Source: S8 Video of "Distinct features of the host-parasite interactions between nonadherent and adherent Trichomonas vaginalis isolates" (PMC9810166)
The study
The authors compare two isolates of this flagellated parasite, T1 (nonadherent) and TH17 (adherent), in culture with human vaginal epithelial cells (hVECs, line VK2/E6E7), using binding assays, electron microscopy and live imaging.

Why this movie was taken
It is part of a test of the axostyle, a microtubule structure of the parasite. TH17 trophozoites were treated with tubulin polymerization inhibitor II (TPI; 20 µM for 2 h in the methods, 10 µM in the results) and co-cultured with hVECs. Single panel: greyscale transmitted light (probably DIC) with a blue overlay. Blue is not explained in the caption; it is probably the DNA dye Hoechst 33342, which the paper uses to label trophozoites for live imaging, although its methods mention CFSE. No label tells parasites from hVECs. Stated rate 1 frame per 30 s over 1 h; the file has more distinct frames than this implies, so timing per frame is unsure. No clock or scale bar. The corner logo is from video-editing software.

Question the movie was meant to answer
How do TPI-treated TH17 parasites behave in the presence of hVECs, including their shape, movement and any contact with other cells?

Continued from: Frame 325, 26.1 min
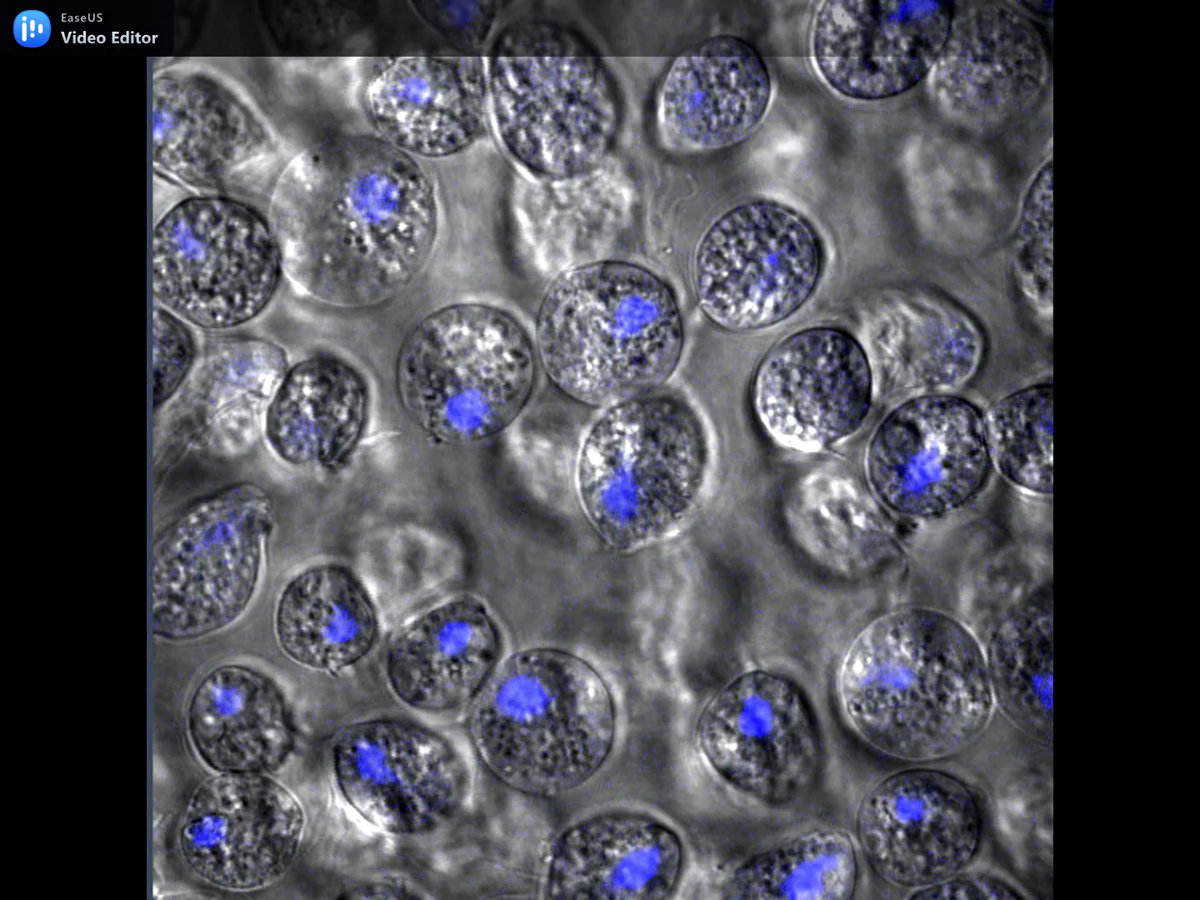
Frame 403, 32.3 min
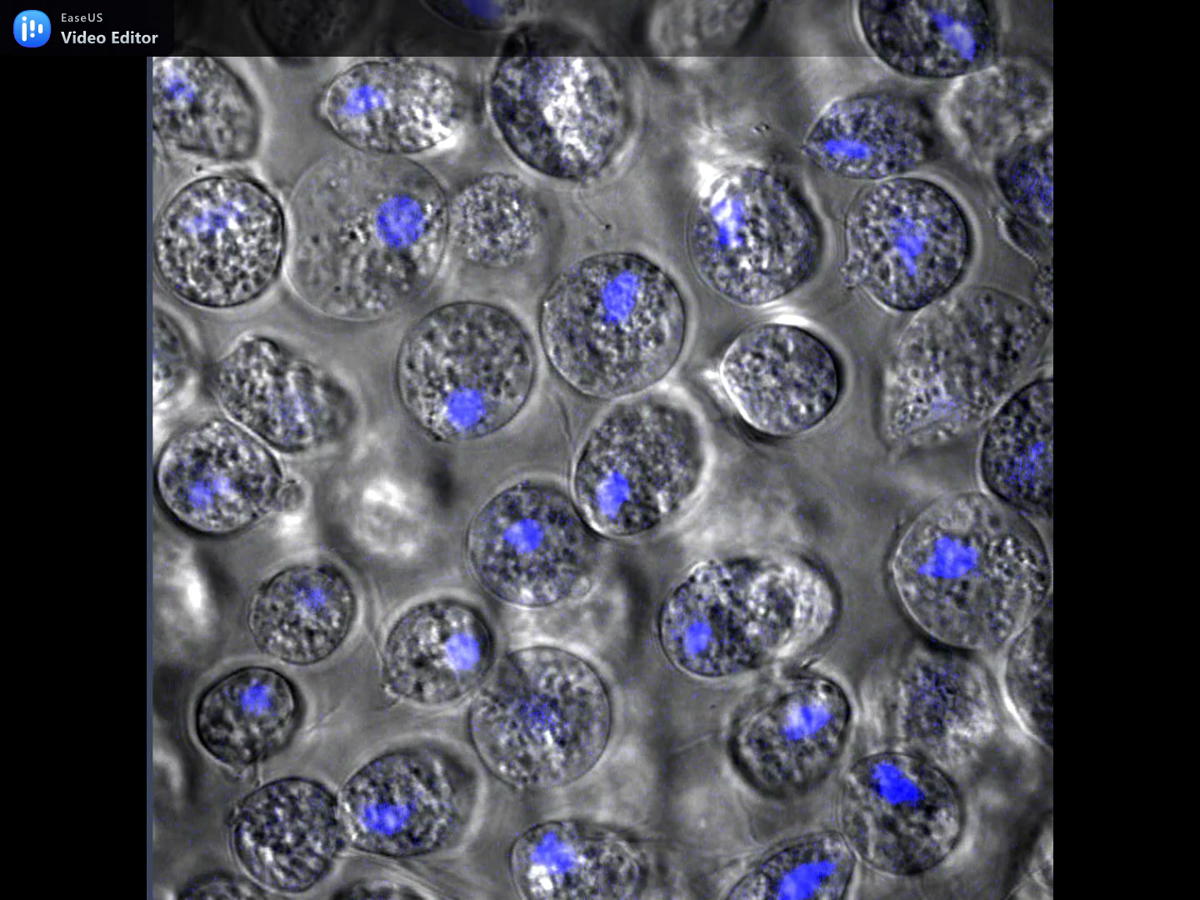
A trophozoite can keep a clear front-rear polarity under TPI. The parasite at lower right, below a changing pair of neighbours, is ovoid at 26.1 min, draws out toward the rear by 27.1 min, and by 30.2 min shows a tuft of flagella beside its nucleus with the body tapering away behind. Its shorter outline at 32.3 min, with the nucleus now at another side, could be turning, reshaping or replacement by another cell. Residual microtubules may support the long form, but no projecting axostyle tip is evident.

Contacts still turn over. A newcomer comes into focus at 29.4 min, reaches the central parasite by 29.9 min and is beside it again at 32.3 min, both cells turning meanwhile with long flagella in view. A small granular body with no clear nuclear signal stays beside the large pale cell from about 30.2 min.

In the lower pair, the large round cell's nucleus dims and spreads from about 28.2 min while its outline stays sharp. The nucleus has probably rolled out of focus, so this cell rotates too, despite its earlier stillness. A leftward parasite now bears a small rounded body, perhaps a bleb. No cell clearly flattens.

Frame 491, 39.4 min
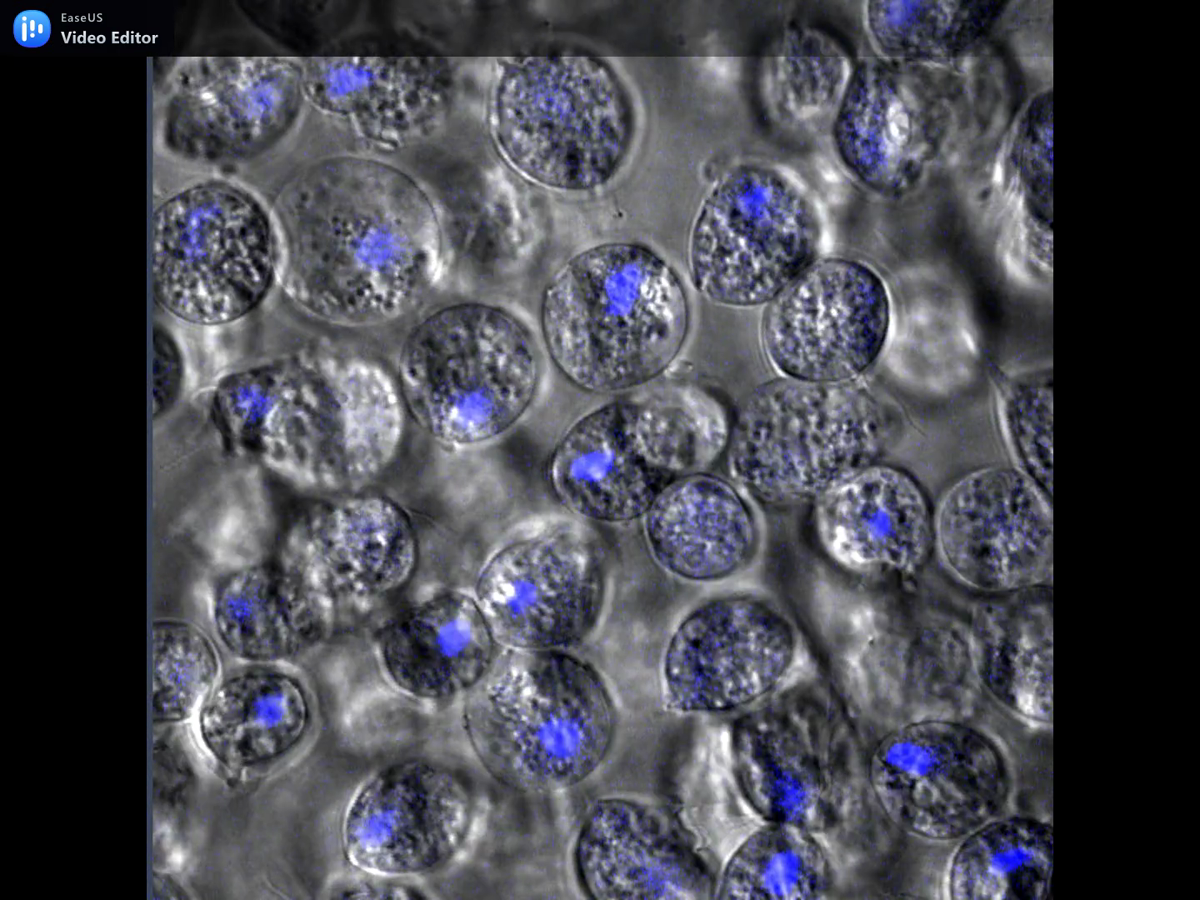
The TPI-treated trophozoites keep exchanging partners, but some settled contacts now gain members. The parasite resting against the central cell leaves it and by 38.2 min touches both members of the lower pair, making a trio. Weak adhesion or crowding could explain this, since visitors to the ovoid parasite on the trio's right still come and go. No cell clearly flattens.

In the trio's large round cell, the nucleus returns from diffuse to compact, now lower in the cell, which supports rolling through focus rather than nuclear breakdown. The central parasite's nucleus likewise draws out at 35.9 min and looks compact again by 38.2 min as the cell turns.

The ovoid parasite becomes pointed from 37.1 min. Its fading nucleus lies near the point at first, so this may be the anterior pole seen by tilting, or reshaping. A small lower-left parasite also has a point, close to its nucleus at 38.0 min and opposite it by 39.4 min. Wavy filaments emerge beside that point from 38.6 min, so it is more likely the flagellar, anterior pole than an axostyle tip, with the nucleus displaced or seen at an angle.

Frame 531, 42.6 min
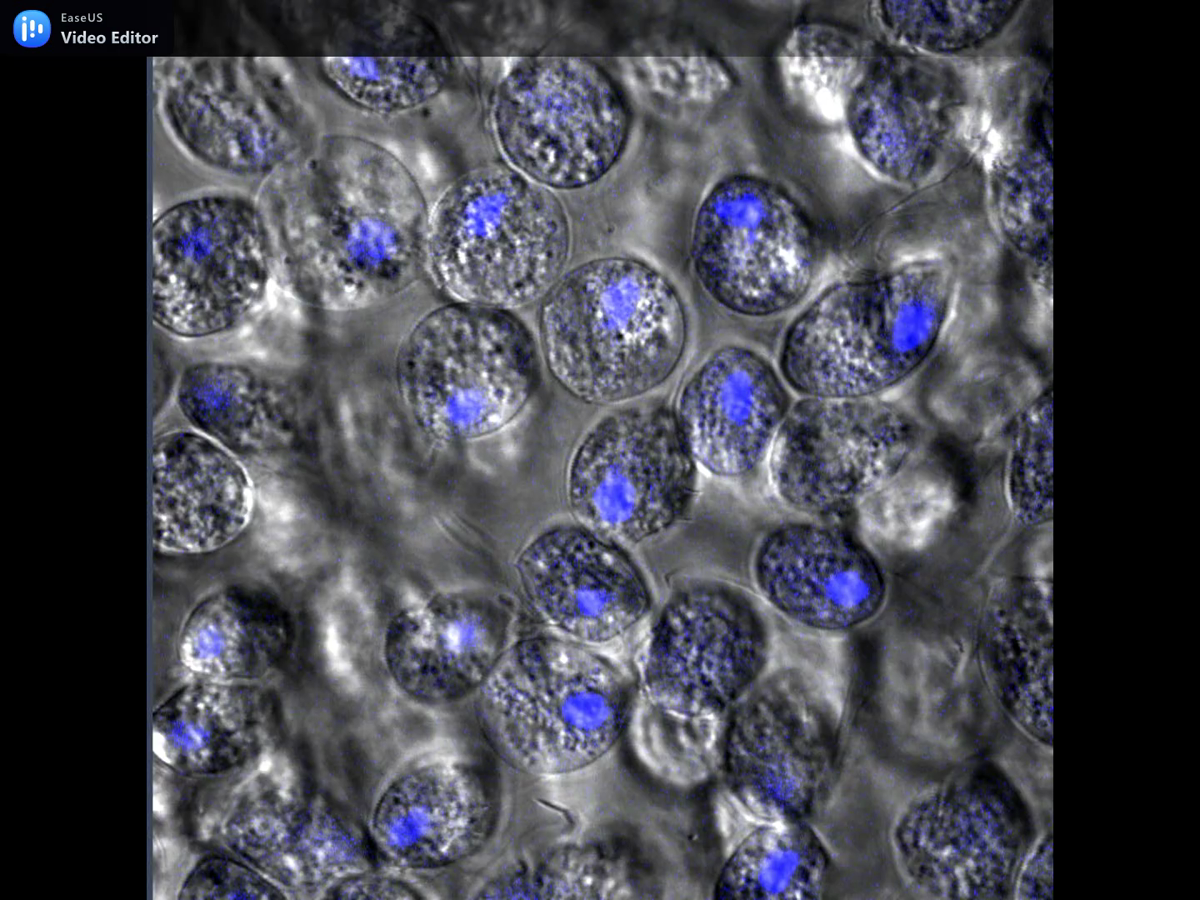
The TPI-treated trophozoites gain and lose contacts together, while the trio's bonds loosen. The upper member turns as its nucleus moves from the left side to the lower side, separates from the small left member and now lies between the large round cell and the central parasite. A newcomer overlaps the central parasite by 39.6 min and still borders it at 42.6 min. Another cell sharpens into focus beside the large pale cell by 41.6 min and stays, probably by settling. Weak adhesion or packing would allow such rearrangement.

The ovoid parasite loses its point by 40.5 min and later abuts the large round cell, so that point was orientation-dependent or a transient shape. The lower-left parasite's filament-bearing point also rounds off by 39.9 min, fitting a pole that turns out of view.

The upper member shows a small point opposite its nucleus at 42.6 min, but nearby filaments make a flagellum possible. At right, a pointed profile carries its nucleus and nearby filaments at the same end, so the point is probably anterior. No cell clearly flattens.

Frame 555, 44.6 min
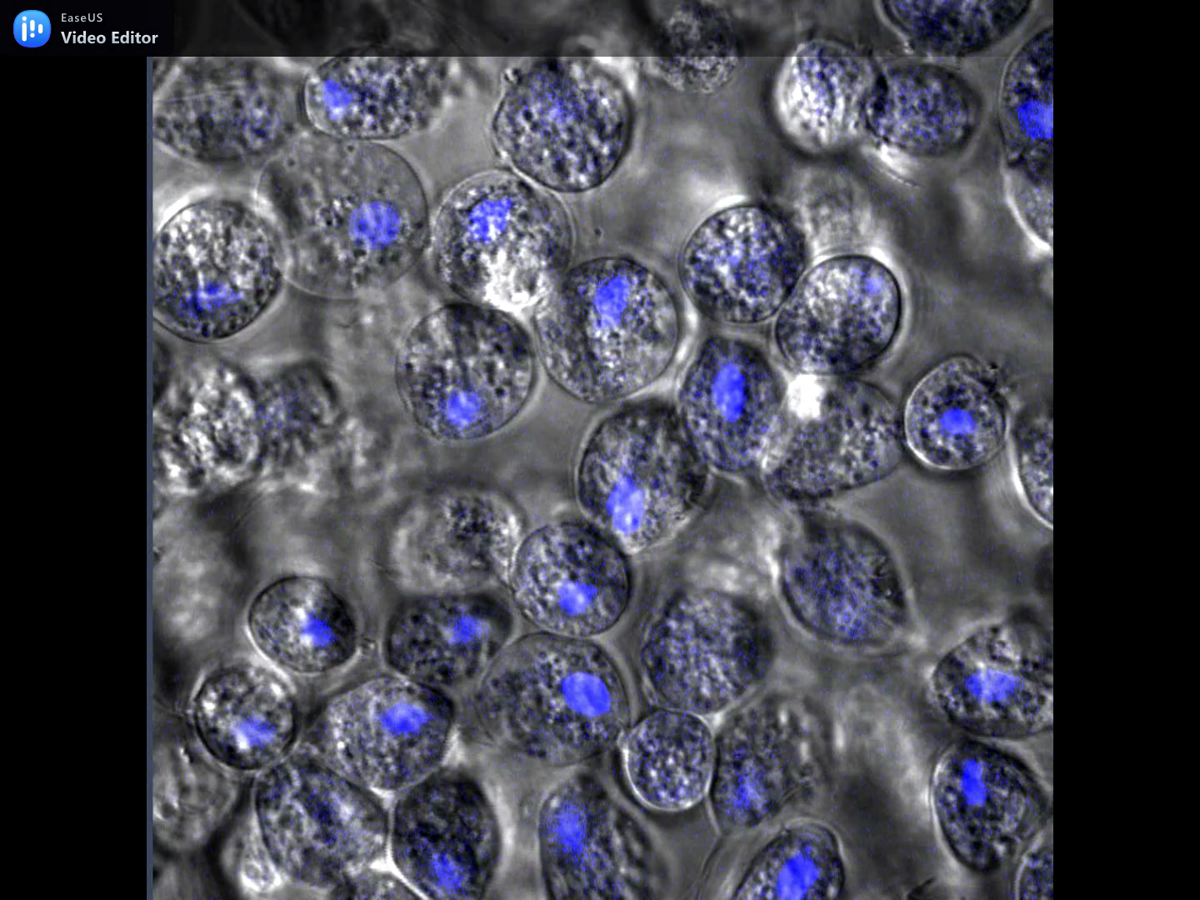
The trophozoites keep turning while in contact, and crowding increases. The pointed parasite at right presents a rounded profile by 42.9 min; by 43.3 min a smaller, rounder profile there meets the parasite above and stays through 44.6 min. End-on turning could hide the pointed anterior and dim the nucleus, though reshaping or replacement by another cell is possible. The upper partner's nucleus broadens, then disappears from focus by 43.9 min while its outline stays sharp, so it probably rolls too. Their contact may be weakly adhesive or just packing, but it does not lock either cell.

A small parasite with edge filaments sharpens into focus farther right at 44.6 min, and more cells gather at lower left, consistent with settling or swimming in. Beside the large pale cell, the left neighbour swings its nucleus from top to bottom, while the pale cell's own nucleus barely moves. This again favours individual rotation over bulk flow. No cell clearly flattens or shows a convincing axostyle tip.

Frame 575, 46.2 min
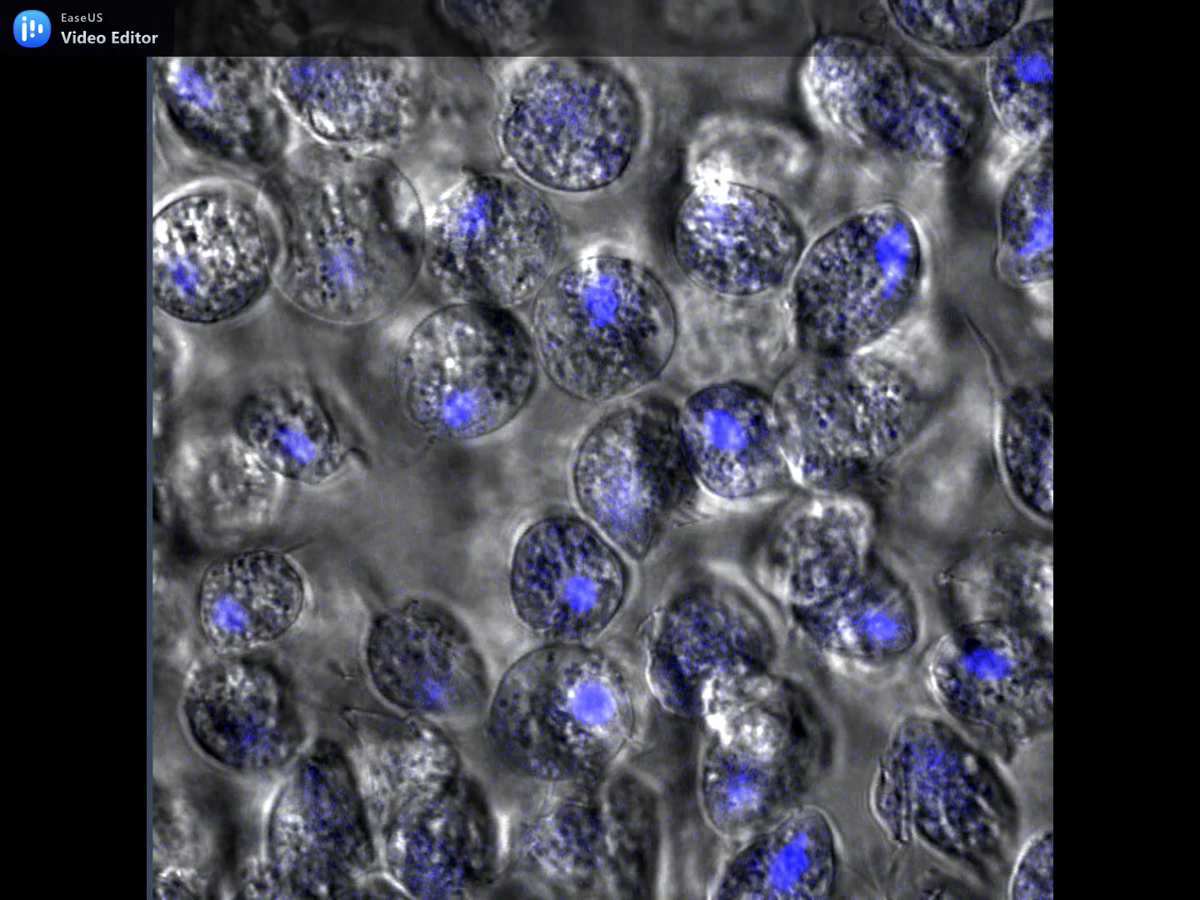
The parasites' profiles keep changing mainly because they turn, which now helps explain the right-hand pair. Its small round member is long again by 44.8 min, with a compact nucleus at the pole away from its partner, and it stays so. This favours end-on viewing over lost shape, although stretching remains possible. The partner's nucleus reappears by 45.4 min, streaks, then blurs at the top, supporting rolling through focus.

The central parasite presents a point at its nucleus-bearing end as that nucleus dims. Filaments lie nearby, so this is probably the anterior pole rather than an axostyle tip. In the large pale cell, the nucleus fades by 45.4 min and stays dim, so this cell probably rolls too.

The small filament-bearing parasite at far right leaves by 45.9 min, so it was not firmly attached. At 46.2 min a long tapered process rises from a cell beyond it; without a visible nucleus, it could be a flagellum or an axostyle tip. No cell clearly flattens.

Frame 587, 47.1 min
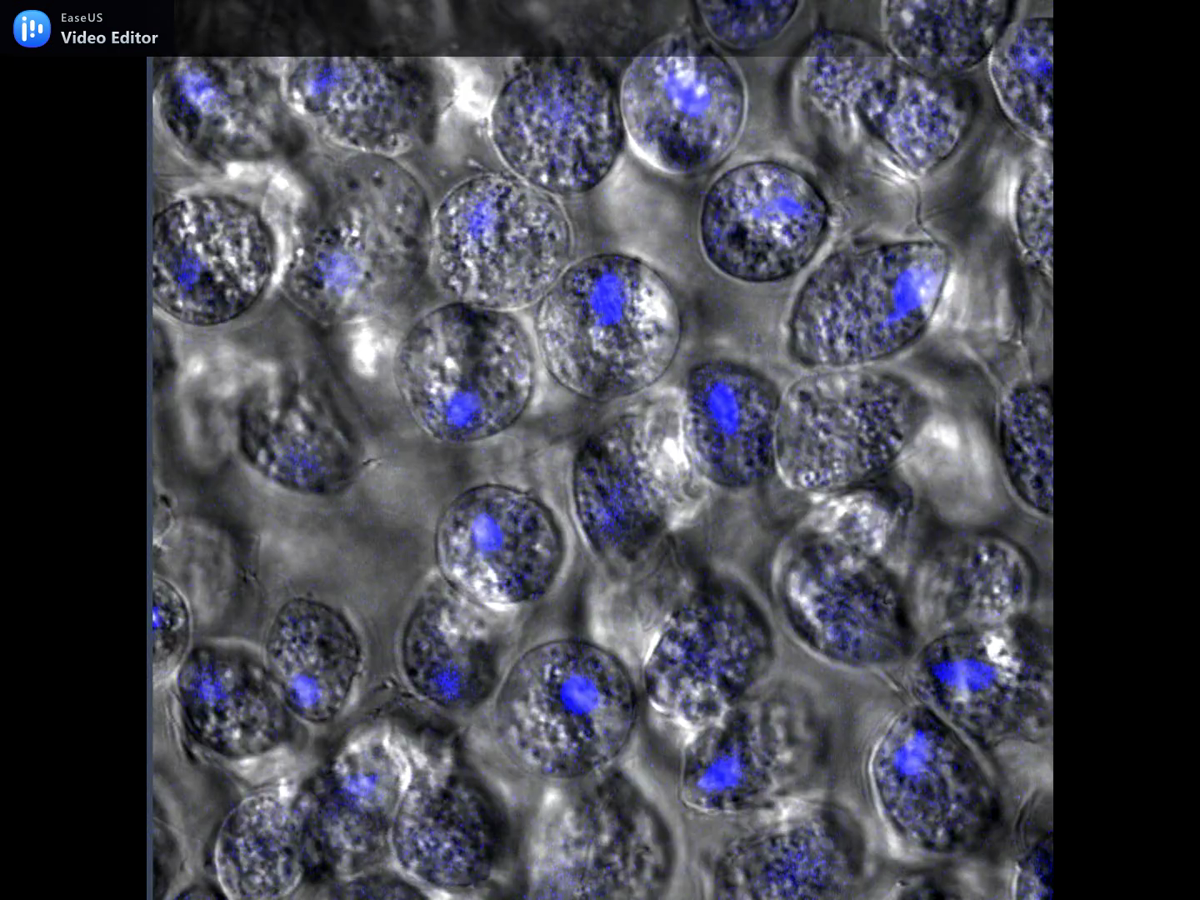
The trophozoites swap partners by swimming and turning rather than by spreading. The trio's upper member moves away from the large round cell and the central parasite, its nucleus swinging from its lower side to its upper left, and by 47.1 min it rests against the small left member. Lower left, another parasite drifts against its neighbour, while a round one sharpens into focus at the top. Such quick exchange fits weak adhesion or crowding.

The clearest polarity is in the lemon-shaped parasite at upper right. It tips over and becomes pointed while its nucleus stays by one pole, tapering into the body, the third cell with this shape. A residual axostyle could align the nucleus, but no rear tip projects. A filament spans from that pole to the cell above, probably a flagellum of uncertain owner.

The far-right process persists but changes angle and curvature, slightly favouring a flagellum over a stiff axostyle tip. No cell clearly flattens.

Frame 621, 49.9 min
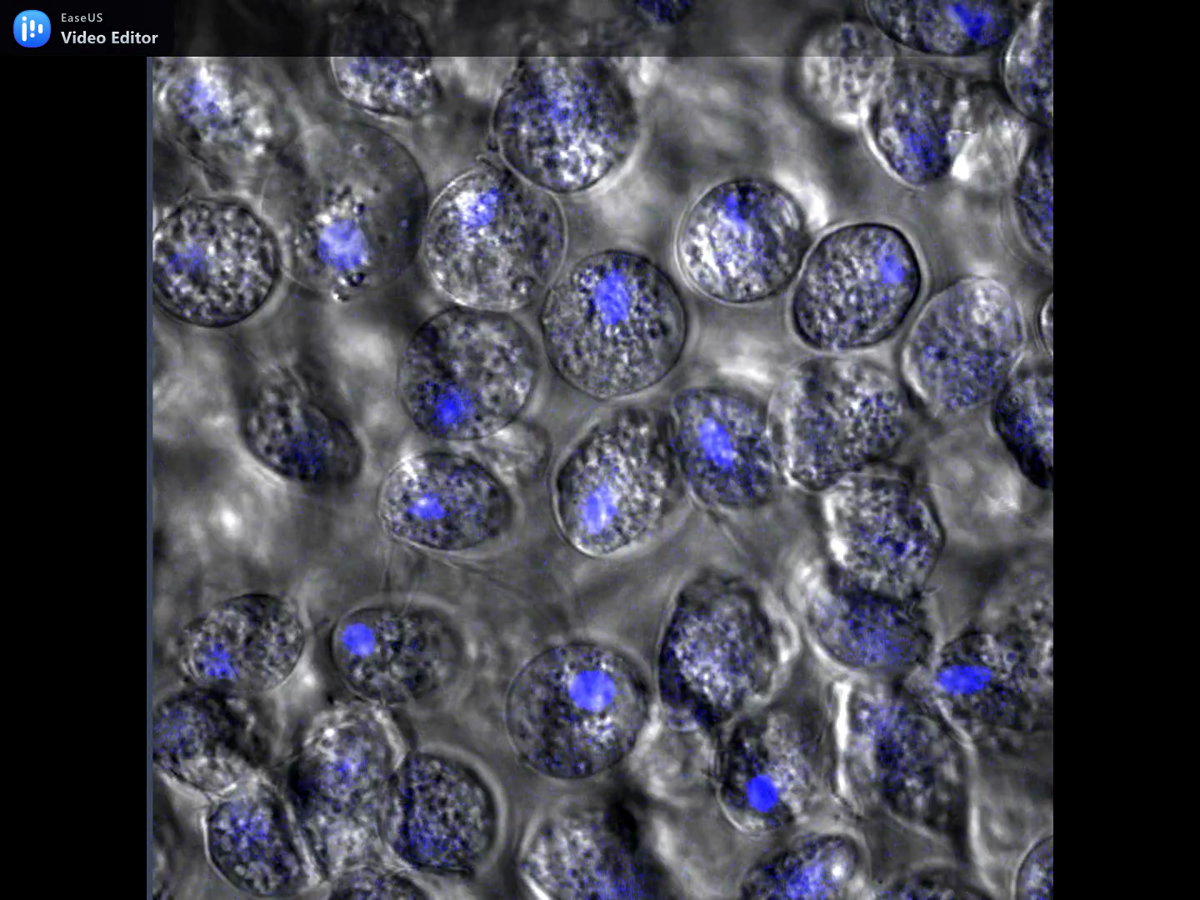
The trio breaks up as its smaller members swim and turn away, while the large round cell stays put with its nucleus barely shifting. The upper member swings to the central parasite's edge at 48.0 min, is back beside the small left parasite at 48.5 and 49.0 min, then moves clear by 49.4 min. The small left parasite rolls as it goes: its nucleus fades by 49.1 min, then reappears at its left pole by 49.4 min. Passing cells cross the group at about 48.3–48.4 min and are gone by 48.7 min. Flagellar swimming against weak contacts fits this better than bulk flow.

The lemon-shaped parasite stretches into a teardrop at 48.0 min with its nucleus near the tapered end, looks round by 49.0 min, then ovoid. Its nucleus dims and returns, so end-on turning is likelier than collapse of its shape, though reshaping or replacement remains possible. The central parasite's nucleus also returns beside its narrow pole, supporting the earlier tilt reading.

In the large pale cell, the nucleus almost vanishes at 47.6 min, then reappears with granules gathered around it, again fitting rolling. No cell clearly flattens or shows a convincing axostyle tip.

